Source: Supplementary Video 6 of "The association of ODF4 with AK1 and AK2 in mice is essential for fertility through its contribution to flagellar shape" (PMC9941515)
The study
The authors delete the Odf4 gene in mice and examine the shape, movement and energy metabolism of the sperm flagellum. ODF4 is a protein of the outer dense fibers, which run along the flagellum. The midpiece is the proximal part of the flagellum (about 22 µm long) and the principal piece the distal part; the mouse sperm head is about 7 µm long.

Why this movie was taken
It is the untreated starting point for Odf4−/− sperm in a demembranation assay, in which sperm are later treated with 0.1% Triton X-100 and then given ATP. Here no Triton has been added: live sperm swim in TYH medium, after about 90 min of incubation according to the assay protocol. Single panel of transmitted light without fluorescent markers, labelled "Odf4-/-" and "Movie 6". Movie 5 is the Odf4+/+ counterpart. No clock or scale bar is visible; the frame interval for this file is not stated.

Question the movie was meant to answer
What shape do Odf4−/− sperm have before detergent treatment, and how, if at all, do their parts and the whole cells move?

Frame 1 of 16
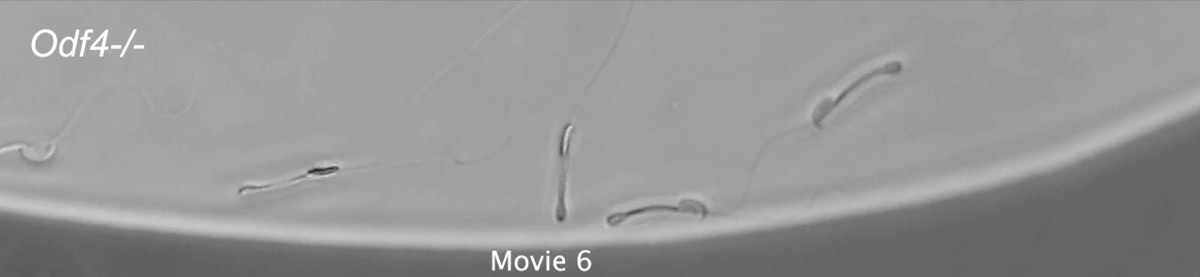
Mouse sperm are being filmed alive, before any detergent. Each has a hooked head, a mitochondria-wrapped midpiece and a longer principal piece. Dynein on the axoneme hydrolyses ATP to slide microtubule doublets, and this sliding is converted into bending waves that normally drive a fairly straight cell head-first. The outer dense fibers flank the axoneme and stiffen it, so losing ODF4 could affect the flagellum's shape, its beating or its ATP supply. Triton will later strip the membrane and ATP will be added, testing whether the axoneme itself can still move; this movie is the starting point.

The mutant sperm are already abnormally folded. In the four clearest cells, a shaft about the length of a midpiece runs from the head to a blunt end, and the thin tail emerges beyond the head instead of beyond that end. A fifth sperm, cut off at the left edge, also has its tail emerging beyond its head, but its bend is out of view. The simplest reading is a hairpin near the midpiece–principal piece junction, with the principal piece doubled back along the midpiece. The end is swollen in three cells, loop-like in one of them, while the left cell shows only a small hook. The swelling is probably a retained cytoplasmic droplet enclosing the bend, though a tight loop of flagellum alone could contribute. One still frame cannot show which parts beat or whether the cells travel.

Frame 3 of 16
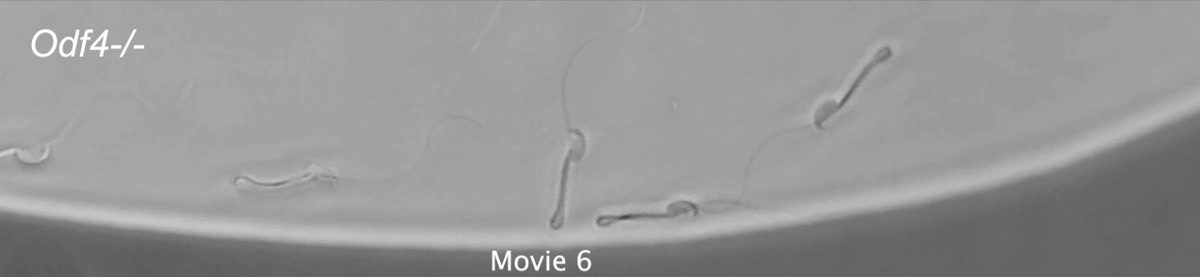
The mutant axoneme is working: dynein in the principal piece is producing bending waves although the flagellum is folded. In the sperm nearest the upper right, the free tail beyond the head goes from an S-curve to nearly straight and back to an S, while the neighbouring upright cell bends its tail sideways. The principal piece must therefore be receiving ATP, probably in part from glycolysis there, as in other mouse sperm work. The folded region keeps its hairpin but flexes as a unit; the upper-right midpiece starts arched, straightens and stays straight.

The upright cell probably rolls, because its head turns from edge-on to a broad crescent; the cell to its left shows a similar change, though defocus makes that one less certain. Progress is slight: the cell at the lower edge advances only a few micrometres, bend first, with its head behind. Since the free tail points past the head, its waves would probably push the folded end forward.

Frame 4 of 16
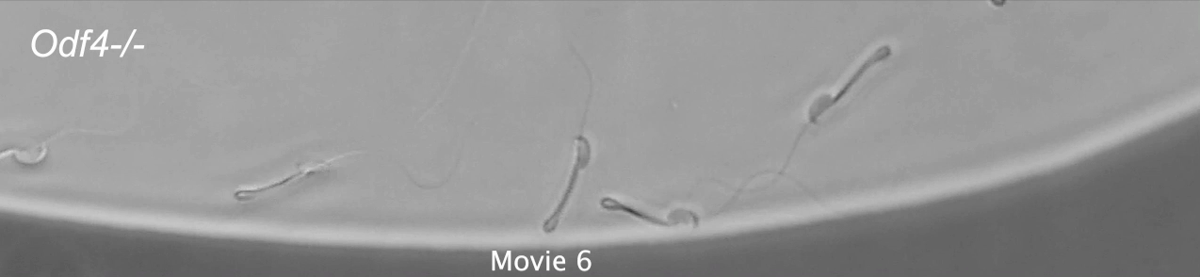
The folded sperm keep beating but turn that work into pivoting rather than travel. In the upright cell, the free tail's bow reverses from one side to the other, as expected when dynein activity switches between opposing sets of doublets, while its folded shaft goes from nearly straight to gently arched. The lower-edge cell rocks: its bent end swings about 5 µm away from the boundary while its head shifts about 2 µm toward it. The head itself barely turns, so the angle between head and shaft changes as well, probably by flexing near the neck, driven by its own beat and perhaps by contact with the boundary.

That cell's slight earlier advance does not continue. The upper-right sperm reshapes its tail while its straight shaft and bent tip hardly move. The blunt end of another sperm just reaches the upper edge of view. The hairpins do not open; probably the doubled flagellum is held together and resists unfolding. In the lower-edge cell, a dark strand rings a clear centre at the tip, and the left cell's tip now shows a strand turning back on itself. Both favour a true flagellar loop, although membrane or cytoplasm could still span it.

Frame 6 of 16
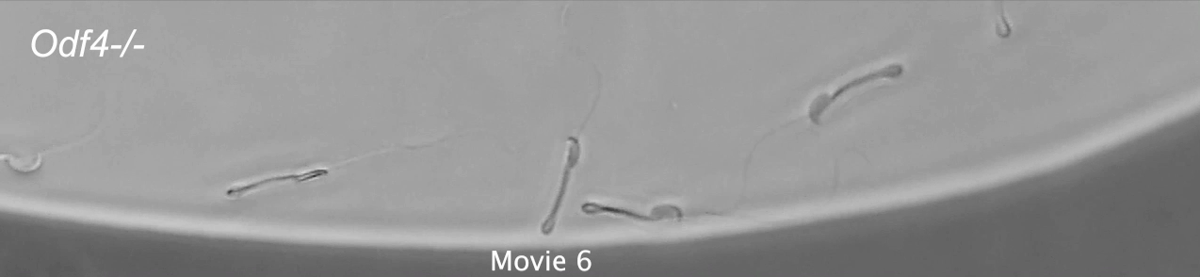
The folded sperm now turn some of their beat into travel, bend first. The lower-edge cell, which had stalled, shifts its looped tip and head together by roughly 4 µm, with the free tail trailing behind the head. The sperm at the upper edge pushes in with its rounded bend leading; its head is out of view, so a swing of its shaft could contribute. The left cell's tip moves about 2 µm bend-first while its head comes into focus, so it probably travels a little, with some tilt. The head of the sperm cut off at the left edge shifts about 1 µm the same way. All fit the idea that waves in the free principal piece push the hairpin forward, though so blunt a leading end probably makes this inefficient.

The upper-right sperm still mostly pivots: its shaft, straight before, arches again and swings the bent tip about 6 µm while the head hardly moves. The folded midpiece is therefore not rigid, but dynein sliding within it and passive bending by the tail's load cannot be separated here. The upright cell's tail bows to one side and back while its head narrows, consistent with rolling. No hairpin opens.

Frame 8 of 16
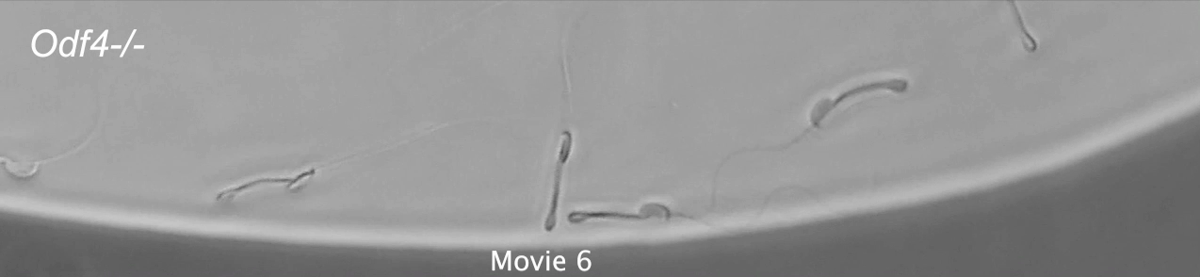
The folded flagella still propel some of the mutant cells, slowly and unevenly. The lower-edge sperm moves its loop and head together by about 3 µm bend-first, then nearly stalls as its shaft straightens and swings parallel to the boundary. The left cell also shifts tip and head about 3 µm the same way; in addition its shaft arches and its head changes angle, suggesting a roll or flexing near the neck. The cell entering from above first swings its hairpin sideways, then pushes it inward as more shaft appears, so real advance is likely, though its head remains out of view.

The upright sperm merely pivots: its tail straightens from a bow, but its bend points into the boundary, which probably blocks it. The upper-right cell's tail passes through a fresh S-curve while its arched shaft swings the tip about 4 µm around a nearly fixed head. Axonemal bending therefore continues in the mutant, while no hairpin opens, which favours inefficient geometry over a failed motor.

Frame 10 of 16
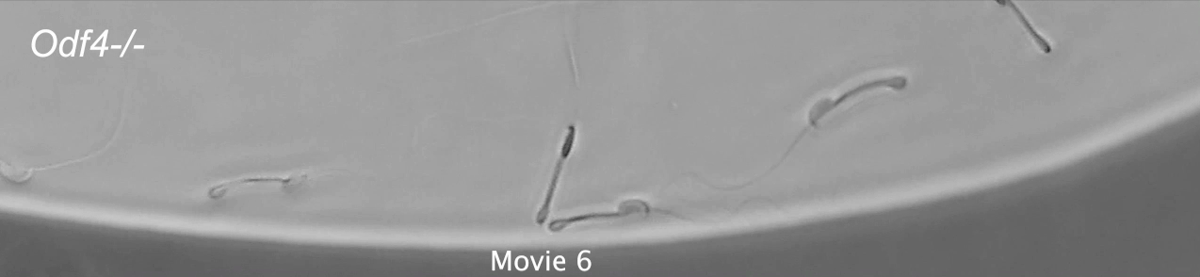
The folded sperm keep converting tail beating into slow, bend-first travel, unevenly from cell to cell. The lower-edge sperm, nearly stalled before, restarts: its open loop and head advance together by about 5 µm, more in the second half, while its shaft arches slightly. The left cell drifts about 2 µm the same way, and its tip and head change profile as it probably rolls or tilts through focus. The sperm entering from above both swings and advances: its shaft swings, and what looks like its head end now reaches the edge of view, supporting real progress.

The upright cell's head darkens and narrows, consistent with rolling, and its tip then shifts about 2–3 µm as the neighbour's loop approaches. Its own beat, contact or fluid pushed ahead of the neighbour could each explain this. The upper-right cell's tail reverses its curvature near the head, yet its arched shaft barely moves, so an active axoneme does not guarantee travel. Every visible hairpin stays closed.

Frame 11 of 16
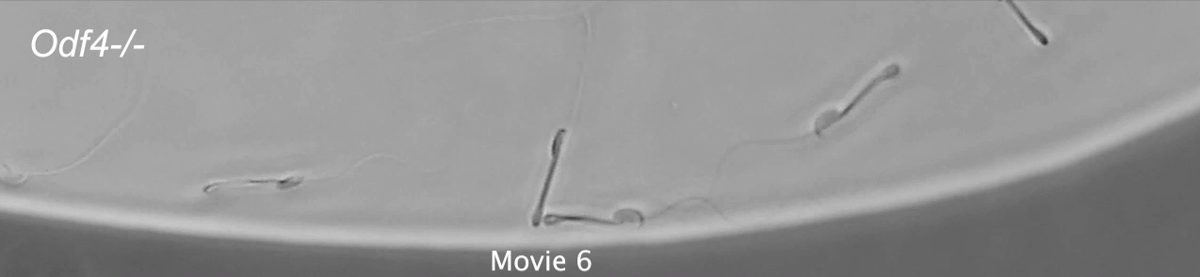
The folded sperm put much of this interval's beat into rocking, with little net travel. In the lower-edge and upper-right cells, the looped or swollen tip swings away from the boundary while the head swings toward it. The lower-edge cell rocks by about 2 µm at each end and the upper-right cell by 3–4 µm. Their free tails also change shape, the lower one bowing away from the boundary and the upper-right one replacing a deep bend with a shallower curve. Torque from the beating principal piece probably turns the whole folded unit. The upper-right shaft also straightens from its arch, so it flexes too.

The lower-edge and left cells each gain only about 1–1.5 µm bend-first. The upright cell shifts sideways by a similar amount, head included, while its broadening head supports rolling. A push on its tip alone would mainly rotate it, so its own beat or local fluid movement probably contributes. The cell entering from above slips back about 2 µm, so its earlier advance is not sustained. No hairpin opens.

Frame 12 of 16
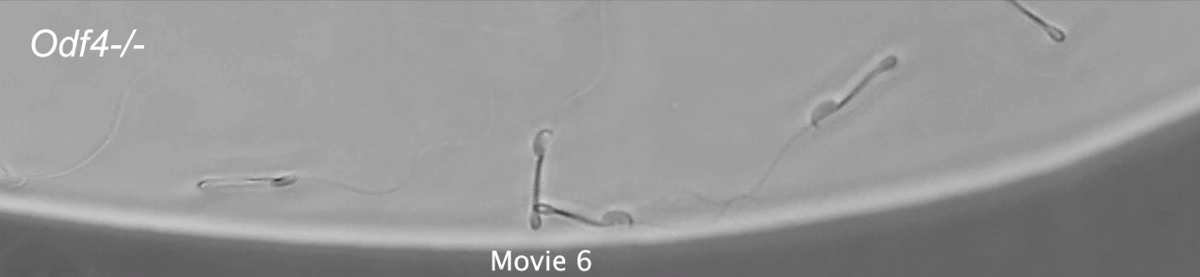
The folded sperm roll and pivot as units while some continue slowly bend-first. In the upright cell, the head opens from a narrow profile to a hooked crescent as the tip broadens into a rounded swelling, strong support for rolling of the whole hairpin. Its head also swings about 4 µm while its tip stays near the boundary. The lower-edge cell advances nearly 3 µm and its loop swings away from the boundary, now overlapping the upright shaft; contact could help turn that cell, although they may simply cross at different depths.

The left cell gains about 1.5 µm as its tail reverses curvature. Its shaft now shows a second, fainter strand running back from the tip, which fits a doubled-back flagellum, although a slightly defocused single shaft can also show two dark edges. The upper-right tail swings toward the boundary while its folded body shifts about 2 µm the opposite way, as expected from reaction to the tail's stroke. The cell entering from above mainly swings sideways. Beating thus persists, and no hairpin opens.

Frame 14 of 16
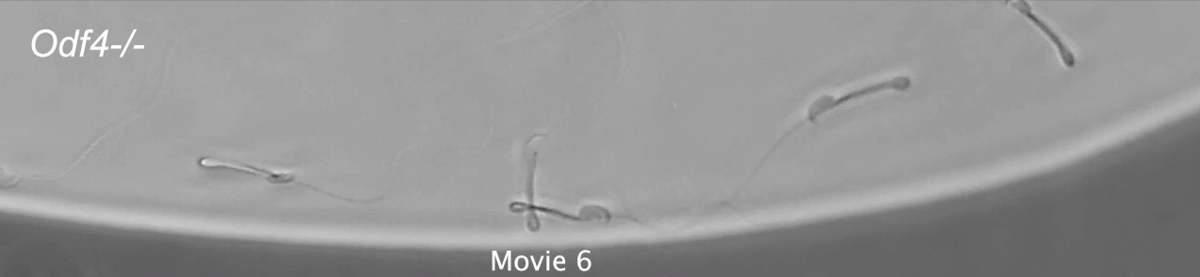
The lower-edge and entering sperm now make their clearest bend-first progress, while the others turn tail beating into swings. The lower-edge cell's loop and head advance together by about 6 µm, and its loop passes right across the upright shaft without visibly catching. The upright cell rocks back and forth meanwhile: its head swings about 4 µm to one side and about 5 µm back while its tip stays near the boundary. The head and shaft blur as they leave focus, favouring the earlier idea of a crossing at different depths, though light contact could still contribute. The entering cell moves inward about 7 µm and brings part of its head into view, so this is true travel.

The left cell gains little: its tail reverses curvature and back while the hairpin swings nearly 6 µm away from the boundary around a head that shifts only about 1 µm. The upper-right tip swings a similar distance toward the boundary, mostly late, as its shaft arches, probably from midpiece bending plus tail torque. Every visible hairpin stays closed, even while flexing.

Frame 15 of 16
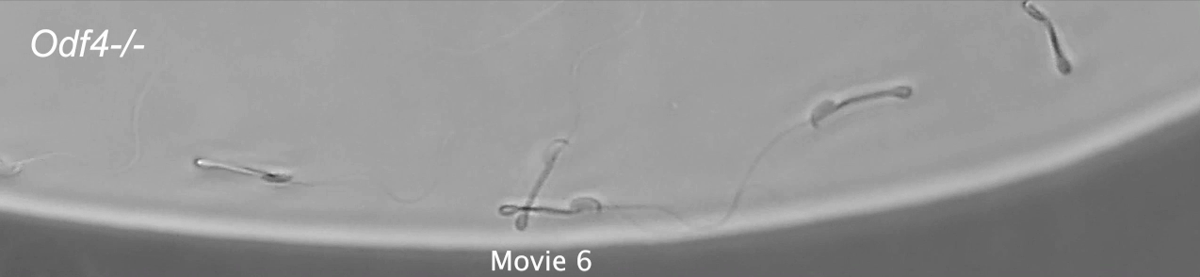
The folded sperm keep beating and still gain little ground for it. The lower-edge cell moves roughly 2.5 µm bend-first, head and tip together, so its travel continues more slowly than before, and its shaft turns parallel to the boundary. The entering cell's tip moves only about 2 µm while its head moves farther, because the shaft swings and a sharp angle appears at the neck; travel and rotation are mixed there.

The upright cell pivots most: its head swings about 6 µm one way while its tip moves about 3 µm the other, the same direction as the neighbour crossing it. Contact or dragged fluid could help carry the tip, but a push there should move the tip farthest, so torque from its own tail probably contributes. Its head regains some contrast and the clear centre of its tip turns greyer inside a rim that remains visible, consistent with rolling or refocusing and with retained cytoplasm within the bend.

The upper-right tail forms a deep S-curve, yet its folded body shifts only about 2 µm toward the boundary. The left cell barely advances. All visible hairpins stay closed.

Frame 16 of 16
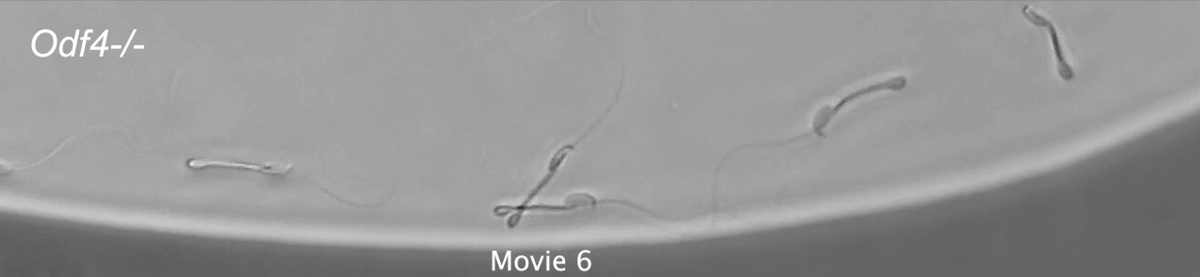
The folded sperm end the movie still beating, with only short bend-first gains. The lower-edge and entering cells each advance about 1.5 µm, head and tip together, and the lower-edge tail changes from nearly straight to bowed. The sperm cut off at the left edge slips about 2 µm farther out of view bend-first, its tail curving behind it.

The upright cell keeps pivoting: its tip moves nearly 3 µm with the neighbour while its head moves about 2 µm the other way. The crossing point stays nearly fixed along both shafts in this short step, so contact or close fluid coupling looks somewhat likelier than a free crossing at different depths; its own tail torque could still contribute. Its head sharpens into a narrow hooked profile, supporting a roll along with a return to focus.

The upper-right sperm rocks as a unit while its shaft arches further: its tip swings about 3 µm away from the boundary and its head about 2.5 µm toward it, as its tail rebends. The left cell's tip shifts about 2 µm, while its defocused head makes travel uncertain.

No visible hairpin has opened in the movie. Before detergent, these mutant sperm therefore have active flagella whose folded shape probably limits propulsion.

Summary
In a mouse sperm, axonemal dynein uses ATP to bend the flagellum, and outer dense fibers stiffen it. These live Odf4−/− sperm have a working motor in a misfolded flagellum. From frame 1, the clear cells show a midpiece-length shaft with a hooked, looped or swollen end, and the thin tail emerges beyond the head. This fits a hairpin near the midpiece–principal piece junction. The free tails bend and reverse by frames 3–4, so the principal piece has usable ATP. Several cells travel bend-first, apparently pushed by the tail trailing behind the head. Scaled to the head and midpiece, the lower-edge cell gains roughly 28 µm by frame 16, the left cell about 12 µm and a sperm cut off at the left edge about 11 µm, while another enters from above in a different direction. The upper-right cell beats throughout but barely travels, which argues against a shared current. The upright cell mainly pivots and rolls against the boundary and is crossed by its neighbour from frame 12. No hairpin visibly opens. Without a clock, speeds and beat frequencies cannot be given.

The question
The Odf4−/− sperm are folded into hairpins before detergent, with the principal piece doubled back along the midpiece (frame 1; loop in frame 4). The free principal piece beats (frames 3, 4, 10), and the folded shaft flexes while the hairpin stays closed (frames 6, 14, 16). Whole cells roll, pivot or advance slowly bend-first; travel is clearest in frames 10–14. In the Odf4+/+ counterpart, Movie 5, the two clear sperm have unfolded, beating flagella and the freely moving one leads with its head, so the folding and the bend-first travel go with the loss of ODF4. The movie answers clearly for shape and qualitative movement in these few cells. Sampling misses fast beats, few cells appear, and most lie near a boundary. It cannot by itself show what holds the fold.

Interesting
First, swelling accompanies the bend in most cells, grey-filled in some views and ring-like in others (frames 4, 14). After Triton (Movie 8), two mutant sperm have no hairpin, only a kink where the thick shaft meets the thin tail, and do not beat; with ATP (Movie 10) an unfolded mutant sperm beats and swims head-first. These are different cells, but they suggest that membrane or enclosed cytoplasm holds the fold and that the axoneme can work without it. Failed volume regulation is one possible cause: mouse sperm lacking the volume-regulated channel subunit LRRC8A have swollen cytoplasm and angulated or coiled flagella (PMC6066314), and TMEM225-null sperm become hairpins between caput and cauda epididymis (PMC10875271). I am moderately confident of the swelling, less of its cause. Membrane dyes, electron microscopy, and osmolality changes in the medium could test this.

Second, the hairpin travels with its bend leading, so a principal piece beating from beyond the head can still push the cell. I am fairly confident of the direction, less so that geometry alone causes inefficiency. High-speed tracking of the same cells before and after release of the fold would compare waveform with thrust.

Third, the upright cell's tip moves with its crossing neighbour (frames 15–16), suggesting contact or fluid coupling. Confidence is low, since this is one pair and its own beat contributes. Depth-resolved imaging, with beads tracing flow, could separate these explanations.

